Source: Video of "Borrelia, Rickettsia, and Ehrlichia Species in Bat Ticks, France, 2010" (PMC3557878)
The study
The authors received six live ticks found in July 2010 on the floor of a bat-infested attic, converted into bedrooms, in southwestern France. They identified the ticks by morphology as adult Argas vespertilionis, a soft (argasid) tick associated with bats and bat habitats, and tested five of them for several groups of bacteria by PCR and culture.

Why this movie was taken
It accompanies the morphological identification with standard taxonomic keys. It shows one live adult tick in ventral view under 10x magnification. No experimental treatment, stain or fluorescent marker is described, so the colours are not reporters. There is a single panel, with black bars at the sides, and no labels, clock or scale bar in the frames supplied. The published video is stated to last 26 s, without audio; the frame interval is not given, nor whether playback is in real time. Which of the six ticks was filmed, its sex and how it was mounted are not stated.

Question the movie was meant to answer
What do the body outline, body surface and legs of this tick look like from the ventral side in a living animal?

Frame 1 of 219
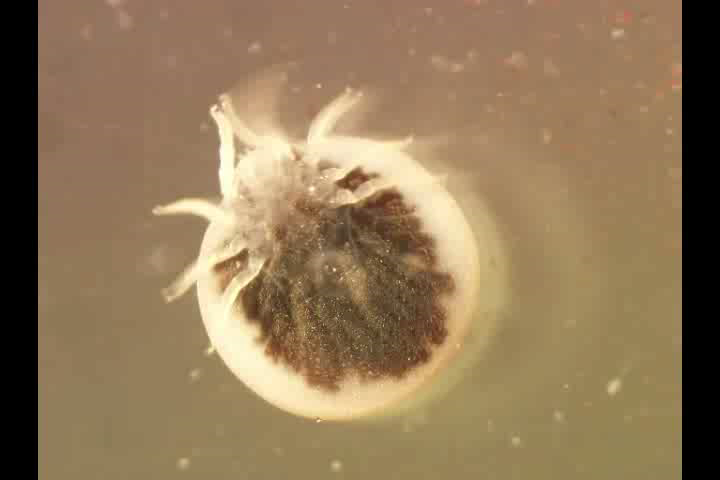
This is a living adult soft tick, *Argas vespertilionis*, lying with its ventral side toward us. Its leathery, unarmoured cuticle encloses a nearly circular body, with the legs arising from the pale anterior region where the coxae cluster. In argasid adults the mouthparts lie beneath this end, so they should be here, though I cannot resolve them.

The tick is unstained, and the dark, lobed mass filling most of the body is probably the midgut seen through the cuticle. Its scalloped edge fits blind-ended caeca, and its red-brown to blackish tone fits stored, partly digested blood. Argasids are known to digest blood slowly inside midgut cells, retain haem residues and survive long fasts between hosts. The pale rim would then be body margin the caeca do not reach. A small pale spot near mid-body may be the anus.

The tick appears to retain a blood reserve, but its last host and meal date cannot be read from this. Its jointed legs are held in varied postures, some stretched beyond the margin and others folded over the venter. The blur around the front legs suggests movement, although defocus could also cause it. Nothing is being perturbed: the movie documents outline, surface and legs for identification.

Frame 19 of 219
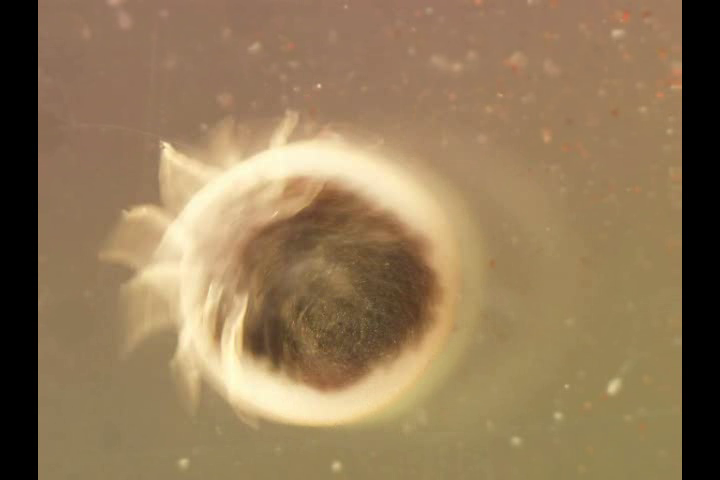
The tick is struggling actively: its legs sweep through the space around it while its whole body swings back and forth about a point in its rear half. The leg-bearing end turns one way, returns and turns again, with little net travel until the latest swing, when the body also slides slightly toward its leg-bearing side. Arc-shaped smearing circles that rear pivot while the surrounding specks stay sharp, so the tick itself is moving. This settles the earlier doubt about the front-leg blur, which probably was movement.

The tick is probably on its back, its legs finding no firm hold, so that their strokes twist the body about its dorsal contact in what may be a righting attempt; the mounting is unknown. In ticks generally, muscles flex the legs and haemolymph pressure helps extend them. The dark gut lobes turn with the body and keep their pattern whenever it sharpens, so I see no separate gut contraction.

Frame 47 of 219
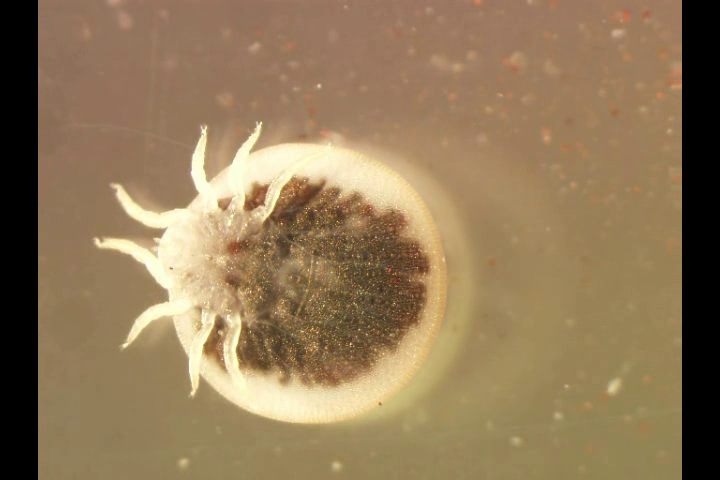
The tick finishes one last large turn, about 35° in all, and then abruptly stops struggling by about frame 22, settling into a near-still pause. It is still belly-up, so if this was a righting attempt it has not worked. Whole-body swinging has ceased, but posture stays active: the two foremost legs, nearly touching at first, gradually spread apart while the others make only small movements. Legs I in ticks carry Haller's organ, a chemical and thermal sensor, so this could be probing or simply postural adjustment. Whether the pause reflects fatigue or loss of a stimulus is unknown.

At rest the tick shows four pairs of legs, ruling out a six-legged larva, and a finely striated body margin. The dark mass resolves into radiating, lobed rows, strengthening the reading as blood-filled midgut caeca; these keep their arrangement, without visible peristalsis. The ringed mid-body spot better fits an anus. Pale threads fanning out near the hind coxae may be tracheae leading from the spiracles, which lie there in ticks.

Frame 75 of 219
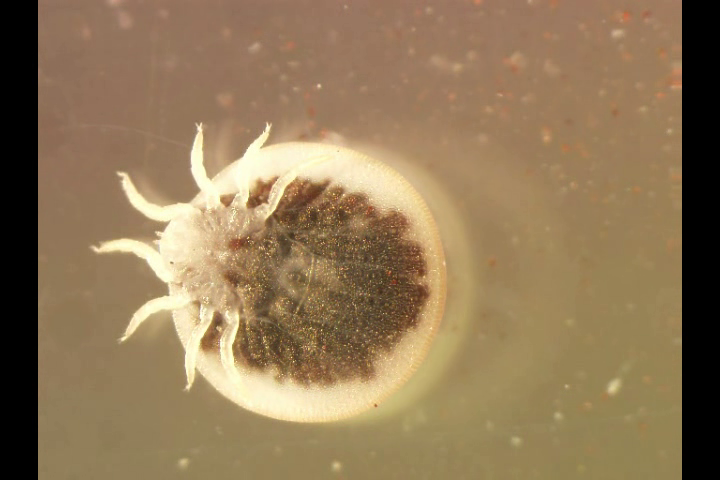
The tick prolongs its pause: apart from a turn of only a few degrees early in this interval, its body stays nearly still, belly-up and without sliding. The legs remain extended around the front instead of tucking in, and the foremost pair opens slightly wider. Because these two legs shift in opposite directions relative to the body, the turn alone cannot explain their spreading. The tick is therefore still adjusting its limbs, although none makes a strong sweeping stroke. Sustained leg posture in ticks reflects a balance between flexor muscle tone and haemolymph pressure, so this quiet phase probably involves low-level motor activity. I cannot tell sensory probing from simple repositioning.

The dark lobes and the pale internal threads keep their arrangement, so there is still no visible gut wave. A small projection between the foremost legs may be part of the mouthparts, possibly the palps, but its structure is not resolved.

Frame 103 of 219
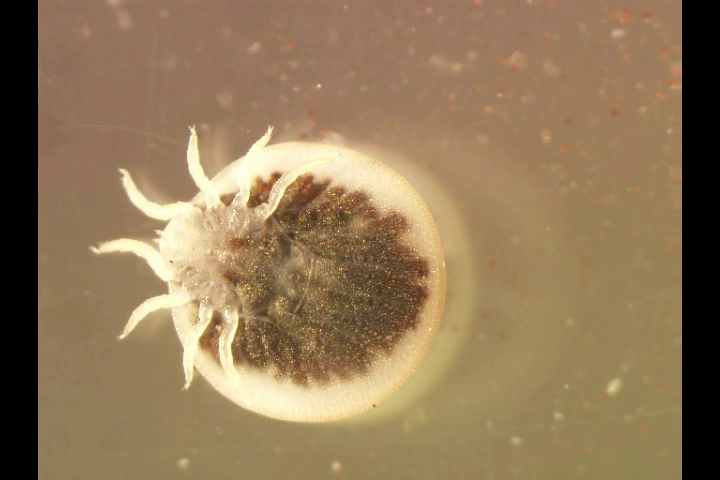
The tick stays in its quiet phase, belly-up and essentially fixed in place. The clearest change is in a single limb: a second leg bends slightly forward, its tip drifting toward the front leg on the same side, while its neighbours hold their positions to within very small shifts. Because the body barely turns, this is probably an independent postural adjustment, and it is much too weak to generate torque for righting.

The leg tips end in what look like small forks, probably the paired tarsal claws. Adult argasids are known to have absent or rudimentary adhesive pads, so they rely on claws catching rough surfaces. If these legs are indeed waving free above the support, the claws have nothing to hook, which would help explain why the earlier struggling failed.

The presumed anus, pale threads and main gut lobes keep their places. Slight differences along the gut's scalloped edge are too small to establish caecal contraction.

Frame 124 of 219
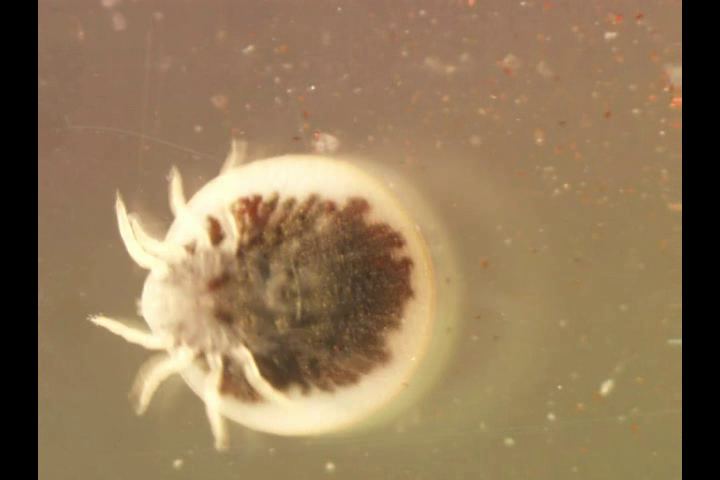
The tick breaks its pause and resumes struggling. After a still start, small leg movements give way to strokes by one front leg, which sweeps back toward the second leg on its side, reaches forward and sweeps back again. With the first sweep the front end turns about 15°, then swings most of the way back. It holds almost still while the leg reaches forward, and turns about 20° the same way as the leg sweeps back again, all around the same rear pivot.

The body turns opposite to the front leg's sweep, so that leg may supply much of the torque, by reaction or by brushing a surface. The return swing came while the leg still lay back, so other legs must share the work. The tick has not righted itself: its venter still faces us. As no new stimulus is visible, renewed motor drive could be spontaneous or follow an unseen disturbance.

The gut mass turns with the body. Its edge looks more broken and the anus less distinct, but focus has shifted toward the background, so this does not show caecal contraction.

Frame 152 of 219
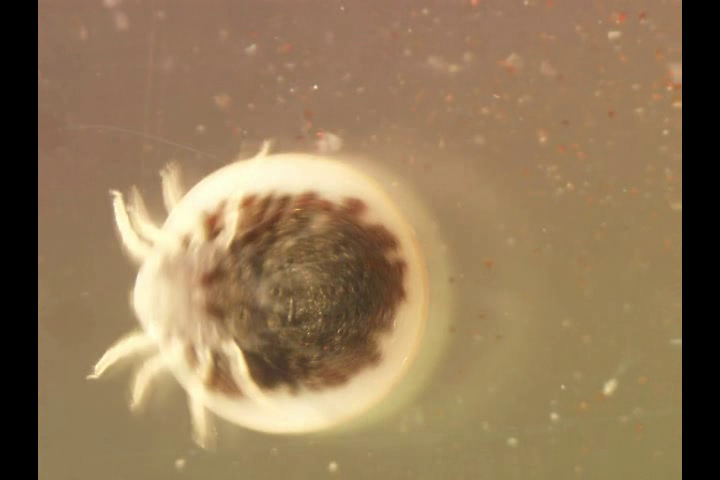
The tick keeps struggling, its front end rocking back and forth about six times around the rear pivot, mostly through 10-20° and roughly once every five frames. Such a regular beat suggests rhythmic motor drive. Both front legs contribute. In the last swings the front end turns about 18° toward one side while one front leg folds back beside the second leg on its side; it then swings back by about as much as the other front leg, first reaching forward, folds back in the same way. Each of these turns opposes a leg's backward stroke, strengthening the idea that the legs supply the torque, probably through alternating left-right drive like that used in walking.

Some front leg tips stay nearly in place while their bases move. Their claws may therefore have brushed or briefly held a surface, weakening my suggestion that they wave entirely free, though their blurring between positions argues against a lasting grip.

The hindmost legs stay folded over the venter, adding no obvious push. The tick slides only slightly forward and remains belly-up. The gut is smeared in arcs around the rear pivot, so this is body rotation, not peristalsis.

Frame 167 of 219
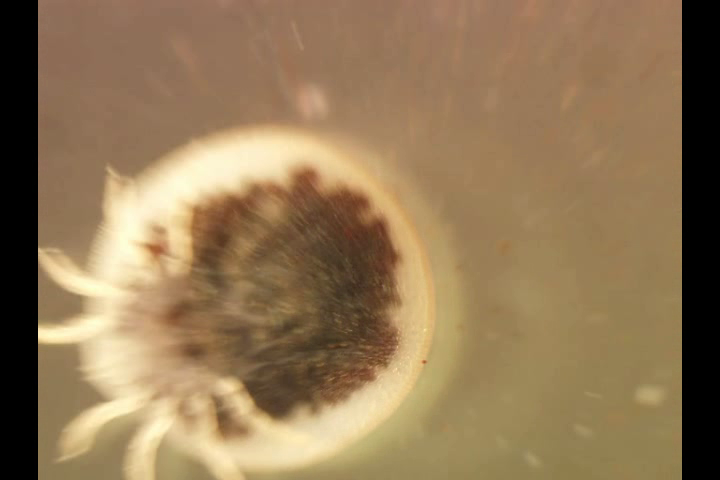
The tick makes one more strong turn, then slows again without righting. One front leg reaches across the front, then falls back toward the second leg on its side as the front end swings about 25° the other way around the same rear pivot. The body returns only partway, and the same leg reaches forward again while the body stays almost still.

Much of the turn accompanies the backward stroke and the last reach produces almost none, which fits a step-like cycle of power and recovery strokes and suggests that the claws brush a surface. However, the turn began during the first reach, so this leg cannot supply all the torque. The opposite front leg's tip also stayed nearly fixed at first while its base moved, so it may have briefly gripped before releasing.

The hind legs stay folded. Once the turning slows, the gut caeca sharpen in the same arrangement, with no visible peristalsis. The tick's final enlargement is camera zoom, shown by radial streaking of the background, not body swelling or advance.

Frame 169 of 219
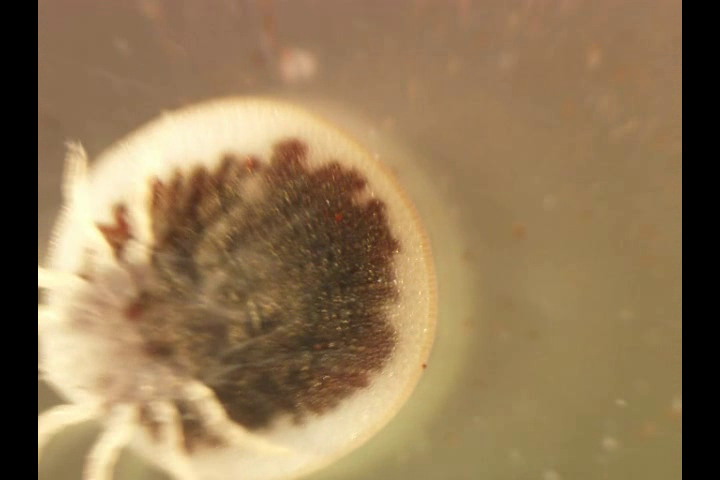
The tick holds almost still, belly-up, in the lull after its last turn. Its apparent growth is still camera zoom: legs, gut lobes and background specks all spread apart by about the same proportion, leaving no clear turn, slide or leg stroke. The visible legs keep their posture, so muscle tone and haemolymph pressure are probably holding them between bouts of stronger motor drive.

The closer view shows the midgut better. A small, forked, red-brown patch near the leg bases looks detached, but the pale band beside it is probably the folded hindmost leg crossing in front of the gut, with a comparable arrangement on the other side. The patch is therefore probably part of a caecum that reaches forward beneath the legs, suggesting that stored blood extends into the front of the body. The lobes only sharpen and enlarge together, so there is still no visible peristalsis.

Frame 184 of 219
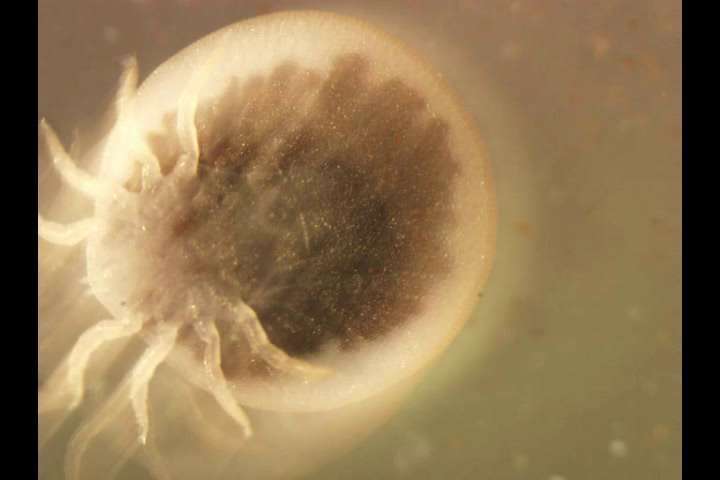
The tick stays quiescent, belly-up, with no leg stroke or gut wave for most of this interval, so its motor drive remains low after the last bout. At the end it is carried backward and toward its anatomical left by about a quarter of its body width in one frame step, with almost no turn. Soft, out-of-focus background specks hold their places, so neither the camera nor that layer moved. The legs that were already in view keep their bends through the jump. Unlike the earlier leg-coupled swings around a rear pivot, this looks like passive transport, probably by the operator moving the surface that holds the tick. The hazy gut and doubled legs reflect that motion, not contraction.

While it was still, sharper detail confirmed that a folded hind leg crosses in front of the gut, supporting the view that the forked red-brown patch is part of a forward-reaching caecum. Gut lobes, pale threads and the presumed anus keep their arrangement. The jump brings all four leg pairs into view, with the front ones extended, so posture is still actively held.

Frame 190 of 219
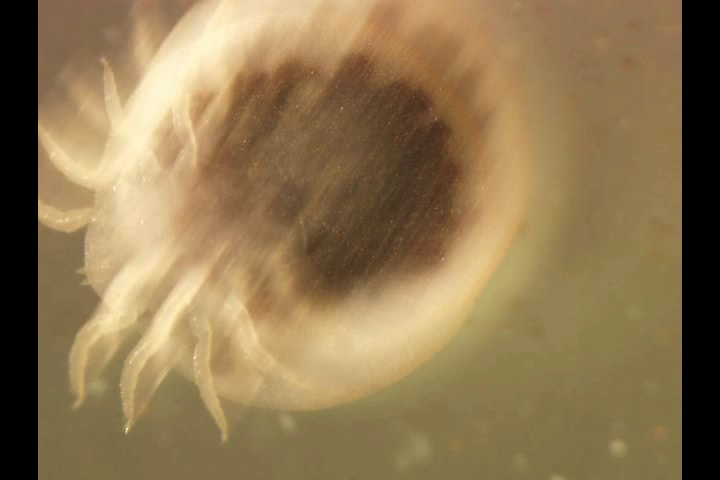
The tick stays quiescent for most of this interval, then is carried suddenly again, backward and to the same side as before. Soft background specks hold still and there is no clear rotation, while doubled legs keep their bends and the gut streaks along a single line. In the lull, sharply focused specks beside the body sit exactly where they would if they had made the first jump with it. They probably lie on the surface holding the tick, so that surface was moved and the tick rode along.

Just after the first shift, both third legs and a second leg move slightly forward relative to the body, and one hind leg changes its angle; the legs then nearly settle. This could be a brief postural reflex, because tick legs carry mechanosensors, or mechanical settling. It does not restart vigorous struggling.

The pause gives a clear view of the venter. Inside the ringed mid-body spot, paired marks resemble anal valves, supporting its reading as the anus. The red-brown patch just beside the midline between the leg bases may be blood in the front of the midgut. The caeca hold their lobed pattern throughout the pause, with no visible peristalsis.

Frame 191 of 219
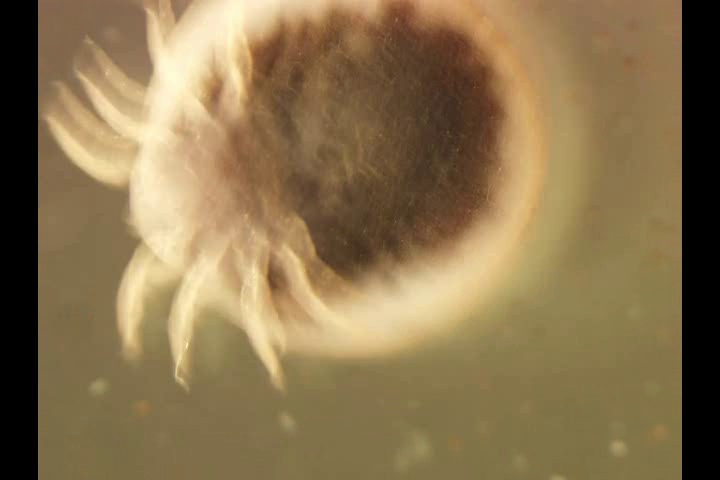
The tick is carried on, backward and toward its anatomical left as before, reaching nearly one-fifth of its body width from where it lay before this displacement began. The soft background specks stay put, while leg tips and the near body margin shift by similar amounts, so there is no clear turn around the old rear pivot. The second to fourth legs on the unobstructed side largely keep their angles, so I see no power stroke that could drive the slide. As in the first jump, the likeliest cause is that the surface holding the tick was moved.

The leg tips travel with the body. If the surface travels too, this says nothing about whether the claws grip it. Muscle tone and haemolymph pressure apparently still keep the legs extended. The doubled legs on the other side could hide a small reflex. The gut and presumed anus are less distinct because of motion and defocus, which does not show contraction.

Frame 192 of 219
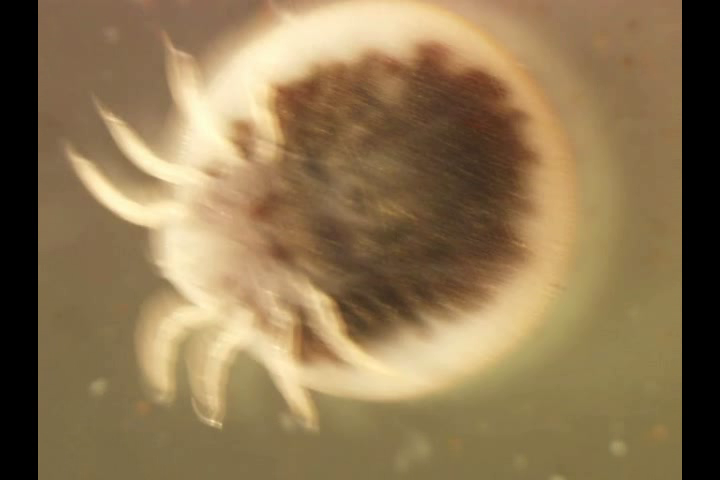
The tick's sideways travel reverses: it is now carried mainly toward its anatomical right, and only slightly further backward, by about one-seventh of its body width in a single frame step. Its own motor output stays low. The hind margin and the leg tips on the less-doubled side shift by nearly the same amount and the soft background specks stay fixed, so this is a slide with no clear turn. The legs largely keep their bends and the hindmost legs remain folded over the venter, so I still see no power stroke that could drive it.

A fast reversal without any leg stroke fits an operator shifting the tick's support one way and then correcting it. A sharp speck beside the body reappears beside the tick at nearly the same spacing as before, supporting that reading.

The caeca's scalloped edge and the forked forward patch have reappeared in their earlier arrangement, confirming that their haziness reflected motion and defocus. Any small leg reflex would be hidden by the remaining doubling.

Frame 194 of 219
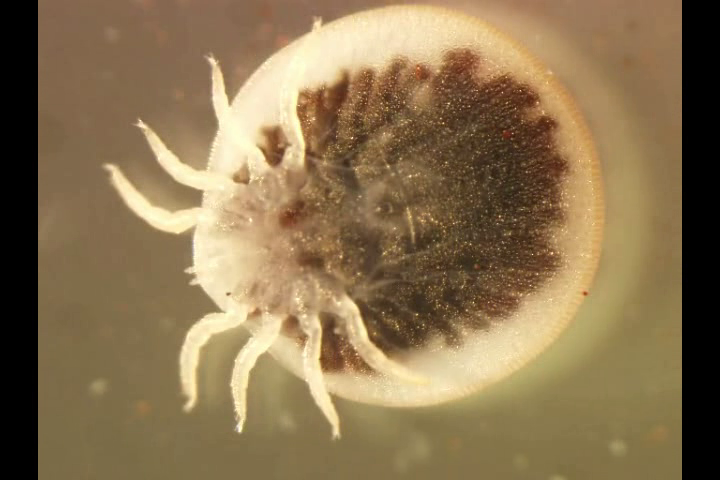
The tick's passive ride slows: it moves backward again relative to its own axis, with some drift toward its anatomical right, by under one-tenth of its body width in total and about 4% in the last step. Over that step the leg tips, forked gut patch and hind margin shift almost equally while the soft background specks stay fixed, so the tick neither turns nor strokes. A sharp speck beside it travels with it, so its support is probably still being moved. The legs keep their bends, consistent with maintained muscle tone and haemolymph pressure.

With motion slowing, the projection between the front legs resolves into two small prongs, strengthening the idea that these are paired palps.

The red-brown patch beside the midline has a darker partner opposite. With the smaller patches between leg bases on both sides, this suggests paired forward branches of the midgut holding blood. The caeca keep their pattern, with no visible peristalsis.

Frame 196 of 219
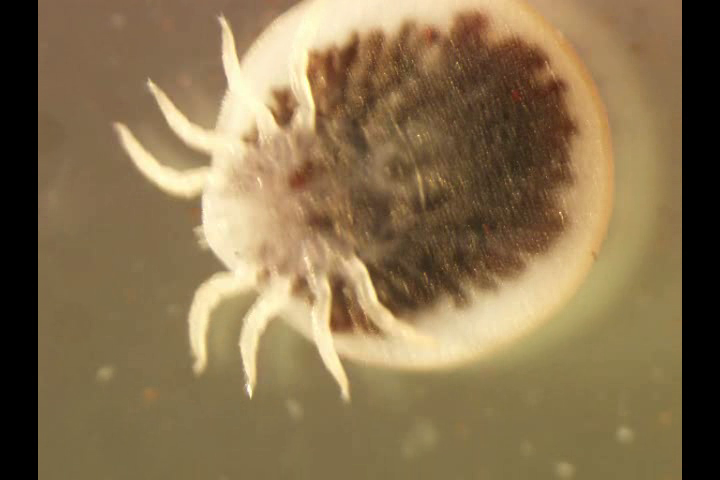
The tick is carried again, and its own motor output stays low. It moves mostly toward its anatomical left and slightly backward by about 10% of its body width, with leg tips, forked gut patch and hind margin shifting almost equally, so it does not turn or row with its legs. The doubling is strongest in legs lying across the motion and nearly absent in those along it, as a slide would produce. The legs then reappear with the same bends, so muscle tone and haemolymph pressure are probably still holding them out.

For the first time since these displacements began, the soft background specks shift too, mainly in the last step and by about a third as much in the same direction. The deeper layer or the view was therefore disturbed as well, leaving about 7% for the tick and whatever carries it. That again points to handling of the setup. Such a ride cannot show whether the claws hold. The midgut caeca re-sharpen in the same lobed pattern, without visible peristalsis.

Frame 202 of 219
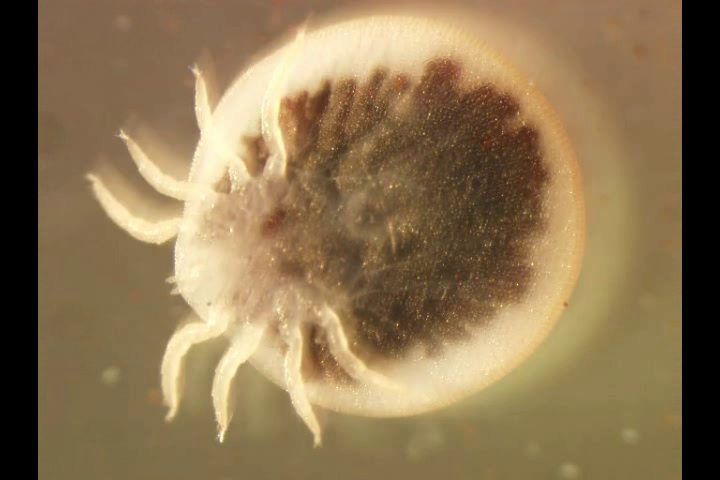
The tick stays quiescent and belly-up for most of this interval, then is carried about 15% of its body width, about equally forward and toward its anatomical right. This reverses the earlier backward and leftward travel, but it does not look like crawling. The leg tips, palps, gut patch and hind margin shift by similar amounts and the legs keep their bends, so there is neither a power stroke nor a clear turn. The soft background specks barely move, so the likeliest cause is the operator shifting the tick's support back. Muscle tone and haemolymph pressure probably still hold the legs out.

During the still phase, the glints that had been smeared into streaks sharpen to points across the body, probably reflecting the fine granular relief of the argasid cuticle. The pale threads branch as they leave the hind leg bases, strengthening the reading as tracheae. The caeca keep their lobed pattern, without visible peristalsis.

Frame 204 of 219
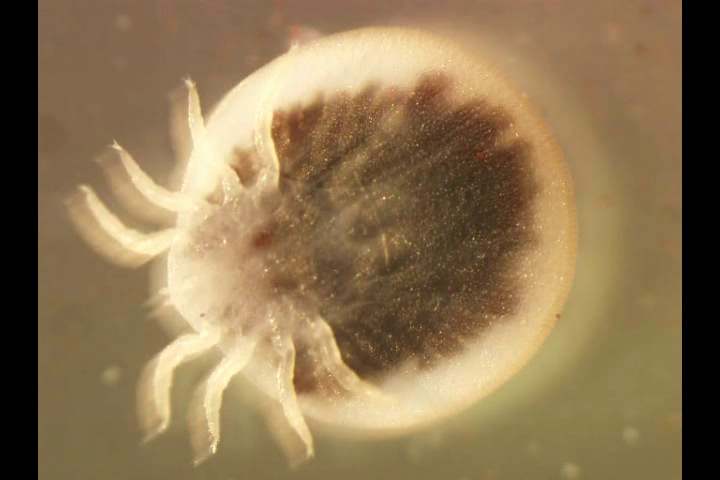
The tick makes no detectable effort of its own. It holds still, belly-up, then is carried forward and toward its anatomical right again by about 4% of its body width, with fainter second outlines reaching roughly twice as far. Leg tips, presumed anus, gut lobes and hind margin shift by nearly the same amount while the soft background specks stay put, so the animal slides without a clear turn. The direction resembles that of the last displacement, so this is probably a continuation of the same movement of its support.

All legs keep their bends. Extended legs still suggest maintained muscle tone and haemolymph pressure, without the alternating strokes of the earlier struggling, so being moved has not provoked a new bout. The second outlines on legs and palps come from whole-body motion, so they do not indicate limb beating or feeding movements. The midgut caeca move as one pattern, again without visible peristalsis.

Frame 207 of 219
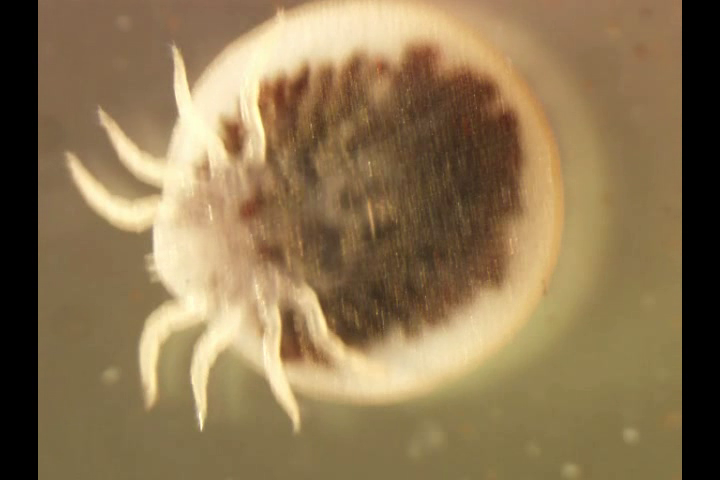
The tick remains passive and belly-up while it is carried in two phases: first forward by about 4% of its body width, then toward its anatomical left by about 8% and slightly backward, slowing at the end. Leg tips, the red-brown anterior gut patch and the hind margin move by similar amounts while the soft background specks stay fixed, so there is little turn and no repeat of the leg-coupled swinging around a rear pivot.

The legs on both sides keep their bends as the direction changes. Stepping or righting would require some limbs to sweep relative to the body. A small sharp speck beside the body again keeps its spacing from the tick, so a shifting support remains the best explanation. Muscle tone and haemolymph pressure probably still keep the legs extended, and whether the claws hold the surface cannot be told.

The cuticular glints stretch into parallel streaks as the whole animal moves. The midgut caeca keep their lobed pattern beneath them, giving no evidence of peristalsis.

